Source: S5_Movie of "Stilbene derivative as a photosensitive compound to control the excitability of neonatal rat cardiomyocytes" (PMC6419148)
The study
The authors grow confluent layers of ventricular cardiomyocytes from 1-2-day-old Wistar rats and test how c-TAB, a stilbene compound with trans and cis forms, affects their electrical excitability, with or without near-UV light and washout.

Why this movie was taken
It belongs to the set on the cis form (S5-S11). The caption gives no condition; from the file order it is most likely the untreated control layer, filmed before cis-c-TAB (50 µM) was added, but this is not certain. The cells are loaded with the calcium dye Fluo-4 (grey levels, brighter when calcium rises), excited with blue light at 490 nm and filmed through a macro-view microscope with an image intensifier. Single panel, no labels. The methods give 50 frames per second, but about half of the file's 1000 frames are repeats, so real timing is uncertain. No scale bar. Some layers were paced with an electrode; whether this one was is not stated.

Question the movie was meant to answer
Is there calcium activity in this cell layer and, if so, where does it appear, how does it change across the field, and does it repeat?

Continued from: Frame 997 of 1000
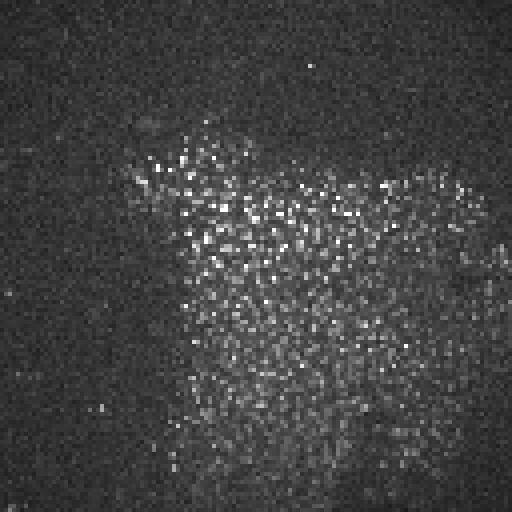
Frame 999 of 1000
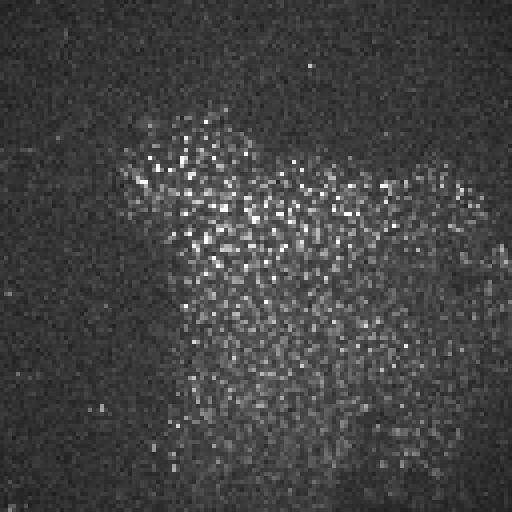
The fourth wave is still recruiting resting cells when the recording ends. Over these two frames, newly active cells appear along the leading edge beside and beyond the slow flank's far end, and a few more fire sideways around it. The middle of the front also gains ground, while the branch toward the opposite side margin barely moves. The same cells stay bright just behind the front, and most newcomers are fainter, as expected if calcium is still rising after each action potential. The pocket's core remains dark, and the lone spot ahead still recruits no neighbours.

The layer is therefore active: four beats have swept it along largely the same route, probably set by uneven coupling and cell composition. Their trigger remains unresolved, especially since the fourth beat had an extra early site. The corner group fires separately and sparsely. No re-entry within the field was seen in the three completed beats; the fourth beat's outcome is unknown.

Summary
This sheet of neonatal rat ventricular myocytes conducts excitation as a coupled tissue. In such sheets, gap junctions pass action potentials between cells, each triggering calcium entry and release, which Fluo-4 reports. SERCA and sodium-calcium exchange probably then clear the calcium.

Four waves crossed the field, reaching about mid-field near frames 21, 355 and 687, and by 983; repeated frames prevent reliable conversion to seconds. The first three entered from the lower edge, advanced quickly through the interior, turned around the end of a slow flank, bypassed a dark pocket and thinned to an arc (frames 73, 407, 741). The thinning reflects slower conduction: transients kept a half-height duration of 30-35 frames while the front slowed about fourfold. The sheet was at diastolic calcium again by frames 199, 533 and 867. The fourth wave combined a new focus inside the sheet with the usual edge entry, joined the familiar route, and was still spreading at frame 999. A sparse corner group fired separately, including a slow wave around frame 659, without igniting the rested sheet.

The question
The movie clearly answers that the layer has calcium activity, and that it propagates and repeats. It appears at the lower edge (frame 1), spreads cell to cell (21-73) and returns along largely the same route (355-407, 687-741, 983-999), with quiet intervals between (199, 533, 867). Sparse local firing also occurs near one lower corner (from the first frames; 325, 659), and single cells fire repeatedly on their own.

It answers only partly where activity begins, because the main source may lie outside the field, although the fourth beat also had a focus within it. The main trigger could be paced or spontaneous, but the interior focus and single-cell firing make it likely that the layer has spontaneous activity. The uncertain condition and timing also mean the movie cannot show any c-TAB effect or give a reliable rate.

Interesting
1. The slow flank persists, and the pocket's core stays dark in all four beats, even after long rests. Resting signal in the pocket matches its surroundings, so a bare gap is less likely than poor coupling, non-myocytes or low excitability; I am fairly confident the defect is lasting, but not of its cause. Staining the same dish for connexin-43, α-actinin and vimentin, with voltage mapping, would distinguish these.

2. The corner group and some lone cells keep rhythms of their own. The group's edge firing shifts from the start of the first beat to about 110 frames before the third. One cell inside the sheet fires roughly every 150 frames throughout; another fires behind the first two waves but ahead of the third. None recruits the main sheet, as expected if a small or poorly coupled source loses its current to resting neighbours. Confidence in independent firing is high, in mechanism low. Compare voltage and calcium signals, and test carbenoxolone, tetrodotoxin and ryanodine separately.

3. The fourth beat entered the edge about 300 frames after the third, against about 330 before, and a patch inside the sheet fired about 10 frames ahead of that entry, spreading outward from its own centre. A spontaneous focus is the best reading, with moderate confidence as it occurred once; whether it is linked to the early edge entry is unknown. Longer, wider recordings with a logged stimulus and time-stamped frames would test this.

